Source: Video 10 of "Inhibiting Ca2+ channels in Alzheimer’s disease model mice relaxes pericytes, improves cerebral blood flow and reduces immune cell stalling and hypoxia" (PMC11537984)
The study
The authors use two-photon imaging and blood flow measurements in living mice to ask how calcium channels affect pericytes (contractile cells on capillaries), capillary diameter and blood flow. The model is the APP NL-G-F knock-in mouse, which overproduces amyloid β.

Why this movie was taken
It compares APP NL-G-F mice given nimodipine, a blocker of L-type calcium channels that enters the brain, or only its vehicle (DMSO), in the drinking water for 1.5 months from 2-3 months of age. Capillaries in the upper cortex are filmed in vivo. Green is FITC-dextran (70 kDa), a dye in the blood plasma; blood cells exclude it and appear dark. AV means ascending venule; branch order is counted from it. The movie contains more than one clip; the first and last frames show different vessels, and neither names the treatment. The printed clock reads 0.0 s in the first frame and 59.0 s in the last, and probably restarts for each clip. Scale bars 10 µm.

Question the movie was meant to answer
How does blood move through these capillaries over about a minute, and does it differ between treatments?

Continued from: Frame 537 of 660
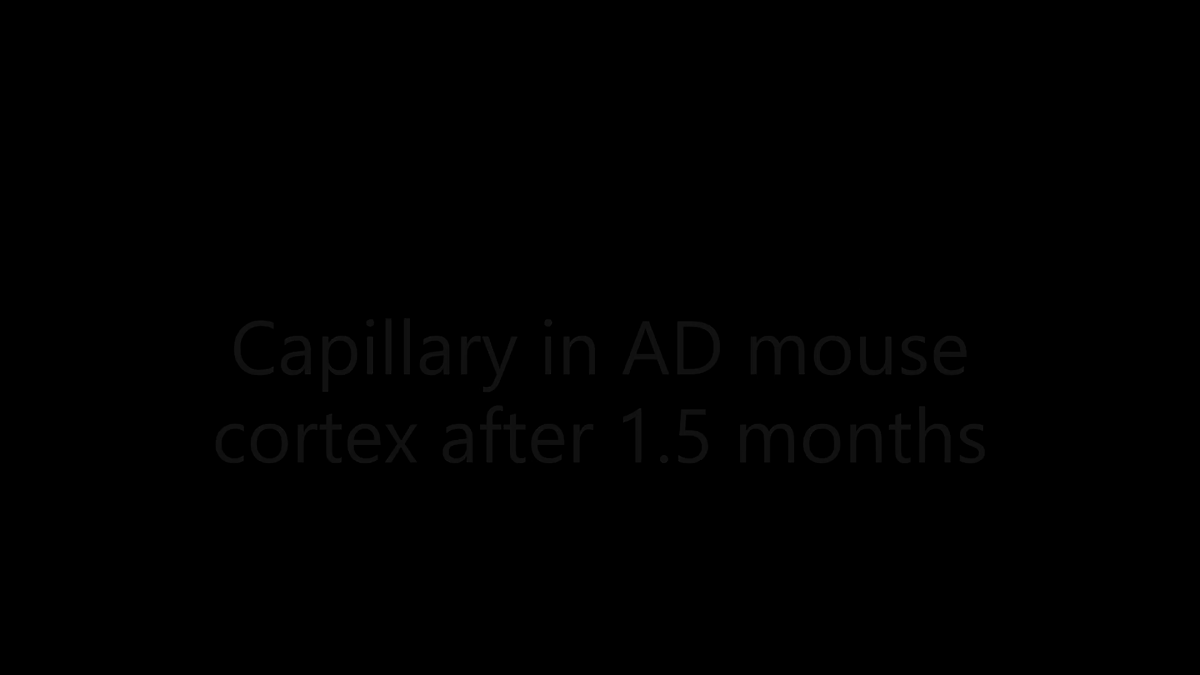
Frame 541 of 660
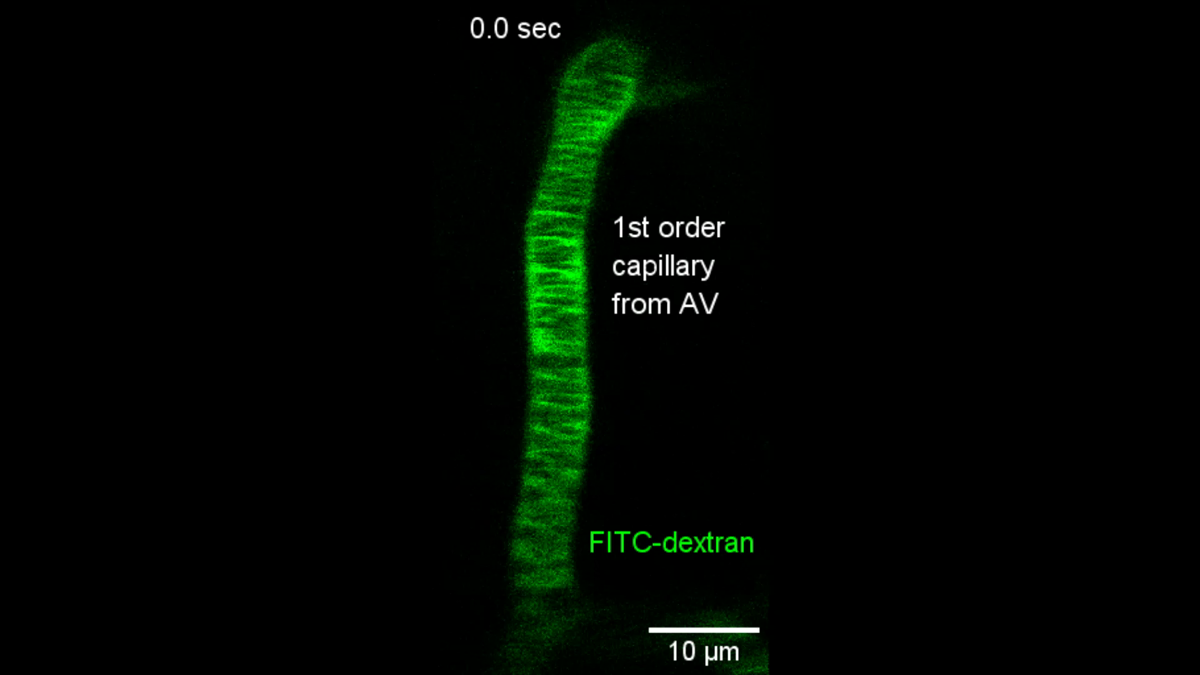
The nimodipine-treated capillary is carrying blood: red cells are crossing its first-order segment, the same kind of segment that was plugged in the earlier clip. Fine dark bands, separated by FITC-dextran plasma, span the lumen along nearly all of its visible length. Many are only about a micrometre thick, much thinner than a red cell, as expected when cells sweep past the scan line within a fraction of a frame. Motion can therefore already be inferred at 0.0 s, although direction and speed cannot.

No long dye-free plug interrupts the roughly 5 µm lumen, so this capillary admits cells that must deform to pass. Relaxed pericytes, higher driving pressure or fewer adherent leukocytes could each explain this, and so could choosing a vessel that never stalled. The brighter middle stretch may hold more plasma or lie better in focus. Later samples must show whether flow lasts the minute.

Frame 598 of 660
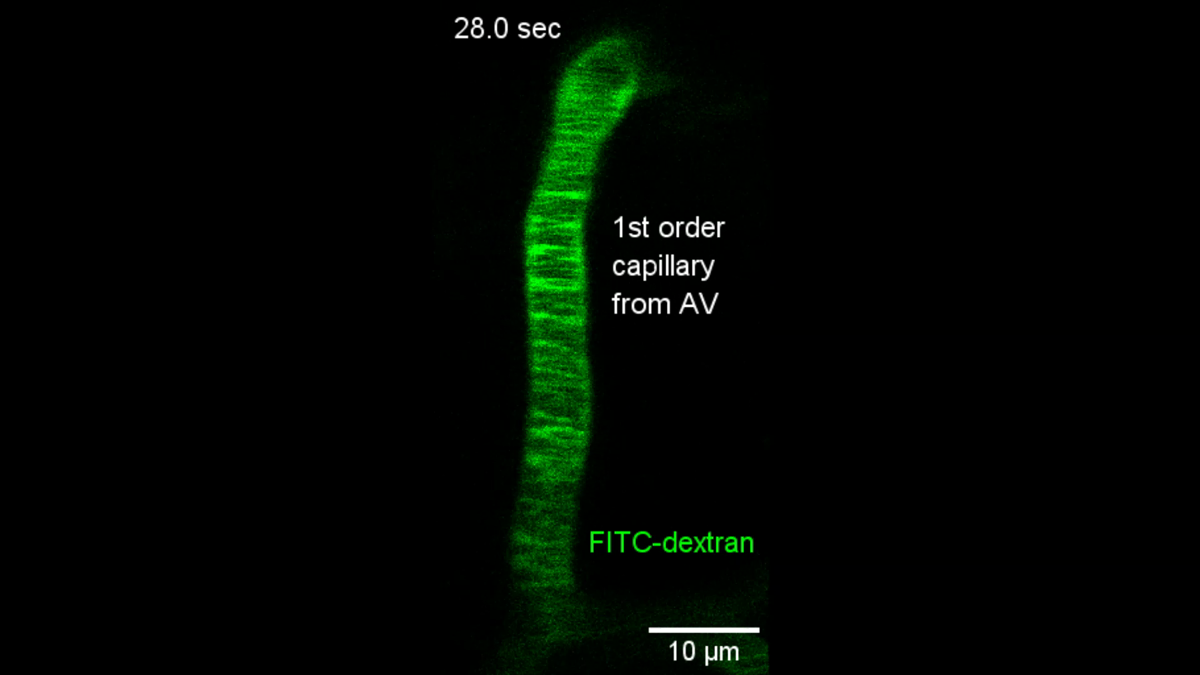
Red cells keep streaming through the nimodipine-treated capillary in every image over 28 s, where the vehicle mouse's first-order segment had stayed plugged. The thin dark bands fall in a new arrangement each second, and no dye-free stretch persists, so cells are being replaced continually. Images one second apart cannot reveal direction or speed, or exclude a pause much shorter than a second between them.

Cell supply is uneven: plasma-rich gaps appear at the bend at 10 and 19 s, and bright stretches end abruptly at 15, 21, 24 and 27 s, each time at a different place along the segment. With cells this fast, such an edge probably marks a change in cell density during the scan rather than a fixed boundary. The middle stretch is often brightest, so focus probably contributes alongside passing plasma.

The lumen keeps its width, so pericyte tone appears steady, as expected under chronic treatment. That fits sustained relaxation, but without a pre-treatment view of this vessel it cannot show that nimodipine widened it.

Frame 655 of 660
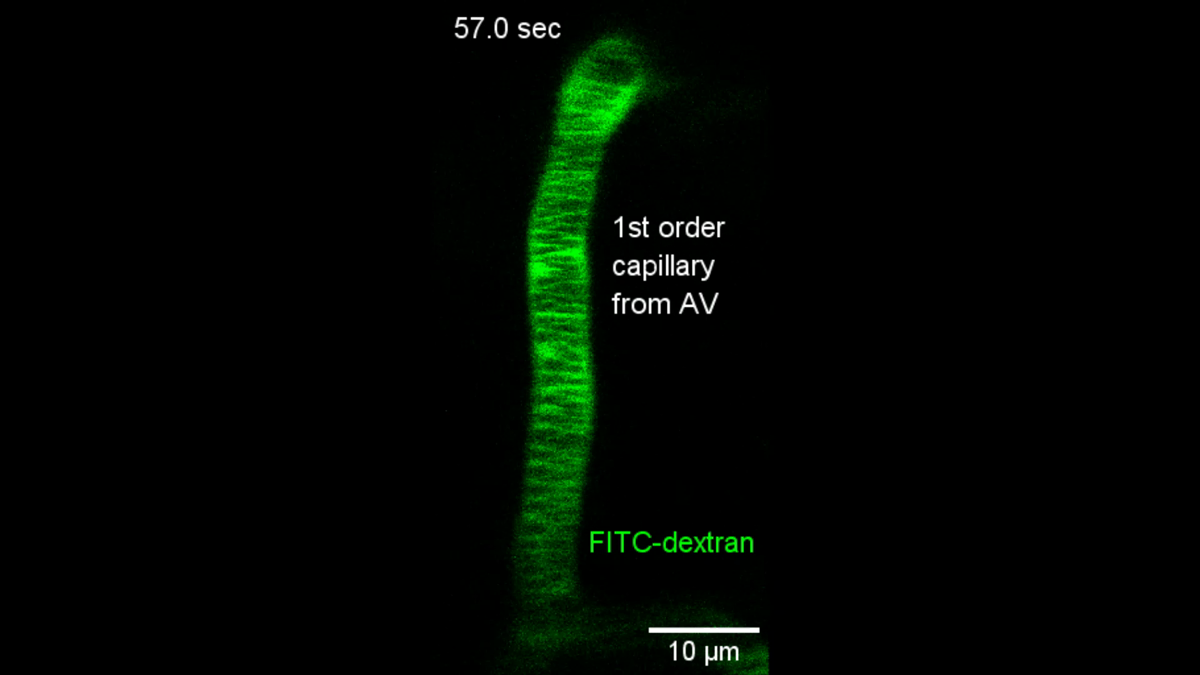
Red cells keep passing through the nimodipine-treated capillary to 57 s, so no lasting stall appears in almost the same span for which the vehicle mouse's first-order segment stayed shut. The thin cell shadows are rearranged every second from the bend to the junction at the segment's other end, and the lumen stays about 5 µm wide, with no sign of a pericyte narrowing or relaxing it.

The most telling moments are repeated, brief dye-poor loads. At 33 s dextran is largely excluded from about 6 µm of the middle segment, broken by a thin plasma line. At 30 and 49 s a nearly dye-free band 2–3 µm long lies just past a plasma-rich stretch, and at 44 and 46 s dim stretches of about 4–5 µm appear. In the next image, one or two seconds later, each is gone and fine bands have returned. Clusters of red cells, or perhaps leukocytes, probably travelled through. The wider band spacing at 33 s could mean briefly slower flow, but one image cannot separate speed from cell density.

A lumen that lets such loads clear fits lower pericyte tone. Stronger driving pressure or less cell adhesion would look the same, and this remains one vessel per treatment.

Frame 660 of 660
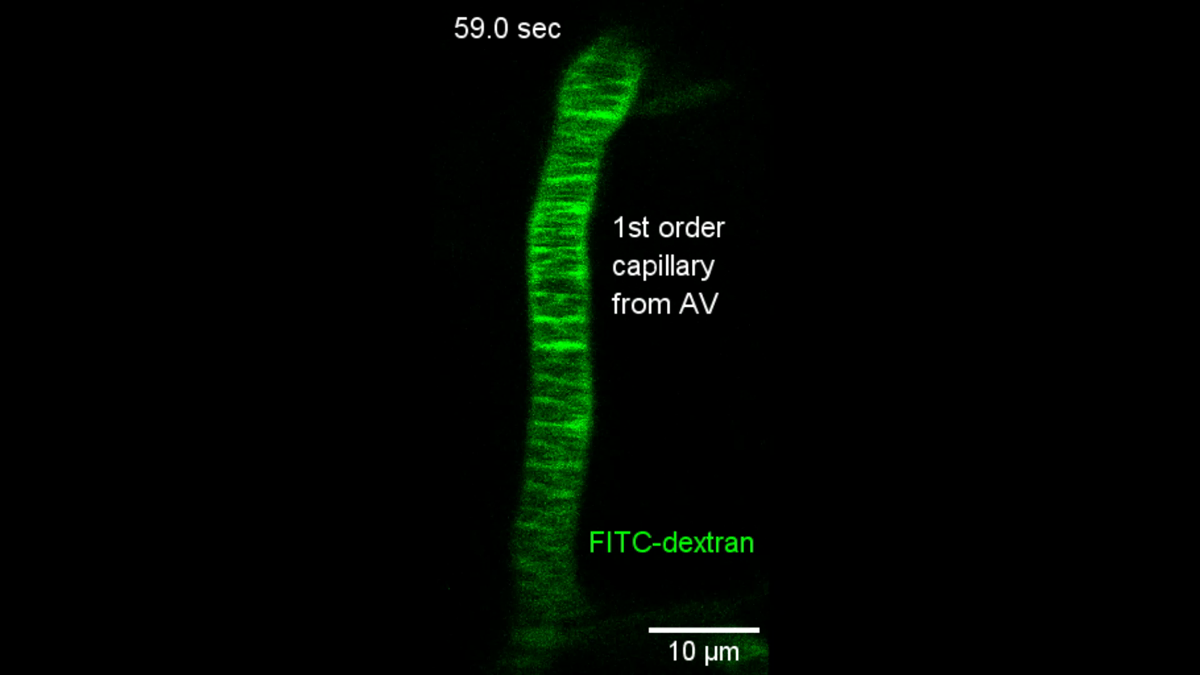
The nimodipine-treated capillary stays open to blood cells through the end of its recording, so over about a minute it shows no lasting stall, whereas the vehicle mouse's first-order segment never cleared. Red-cell shadows are rearranged at 57, 58 and 59 s, so the cells are replaced within a second, with no visible change in lumen width.

Cell supply still fluctuates. At 58 s a plasma-rich middle stretch ends abruptly, and by 59 s it has been replaced by distinct bands, which may reflect a change in cell density, since their average spacing stays within the range seen earlier. The dye-poor spot in the bend at 57 and 58 s, banded again at 59 s, is one of many that came and went there during the minute. Cells probably cross the plane obliquely as the vessel turns in depth, so it is not evidence of a cell being held up.

The contrast fits the idea that blocking L-type channels lowers pericyte tone and lets cells pass. Neither clip shows pericytes or calcium, and one vessel per condition cannot establish how often stalls occur or why.

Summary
Blood cells must deform to pass through cortical capillaries. Pericytes can narrow these vessels when calcium enters through L-type channels, so chronic channel block should ease passage.

In the first clip, titled as an AD mouse after 1.5 months of vehicle, a roughly 14 µm dye-excluding plug, either a leukocyte or packed red cells, filled a first-order capillary near the ascending venule from 0 to 59 s. It never cleared. Around 34 s its venule-facing end shifted by less than 1 µm, while the lumen beside it kept its width. Red cells kept moving in both upstream branches, probably turning from one into the other, while the stump held only plasma. The venule kept flowing, probably fed by other tributaries.

After a title naming nimodipine, the second clip shows a first-order capillary about 5 µm wide. Its red-cell shadows were rearranged every second from 0 to 59 s. Brief dye-poor loads of about 2–6 µm, at 30, 33, 44, 46 and 49 s, were each gone in the next image checked, one or two seconds later. Pericytes and calcium were not imaged in either clip.

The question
The movie answers this partly. Over about a minute, one first-order capillary in a vehicle mouse stayed blocked (frames 211–330) while its neighbours flowed, and one in a nimodipine mouse kept passing red cells without a lasting stall (frames 541–660). Titles name both treatments (frames 41 and 521).

The contrast fits nimodipine reducing stalls, but one vessel per condition, the first introduced as a "capillary block" and so chosen for it, cannot show how often stalls occur. Nor can it separate relaxed pericytes from altered driving pressure or less leukocyte adhesion. Direction and speed were not measured, and images one second apart cannot give them.

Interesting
1. Red cells appear to bypass the dead end by turning between the two upstream branches. If both normally drained into the blocked segment, one must have reversed its flow, so a single plug could redirect blood locally. In simulations of mouse cortex, reversals mostly occur when the blocked capillary has two inflows or two outflows (PMC8421069). I am moderately confident of the bypass but not of the reversal. Line scans in all three branches before, during and after a stall would test it.

2. The blocked capillary's dye-filled lumen is narrower, about 3.6 µm before the plug and 2.4–3.0 µm beyond it, against 5 µm in the treated vessel, and the plug sits at that step. This could reflect pericyte tone, low pressure behind the plug or ordinary variation. Confidence in a treatment effect is low. Labelled pericytes and repeated diameter measurements of the same vessels, before and during treatment, would help.

3. The plug's length suits a single neutrophil: in another recording from this study, labelled neutrophils stretched to about 10–19 µm beside an ascending venule, with mostly clear plasma ahead of them, but passed on within seconds. Here the plug held for the full minute. Confidence that it is a neutrophil is moderate to low. Leukocyte labelling would settle it, and local photobleaching with z-stacks would show whether the plug seals plasma or the dimmer dextran beyond it is only a matter of depth.

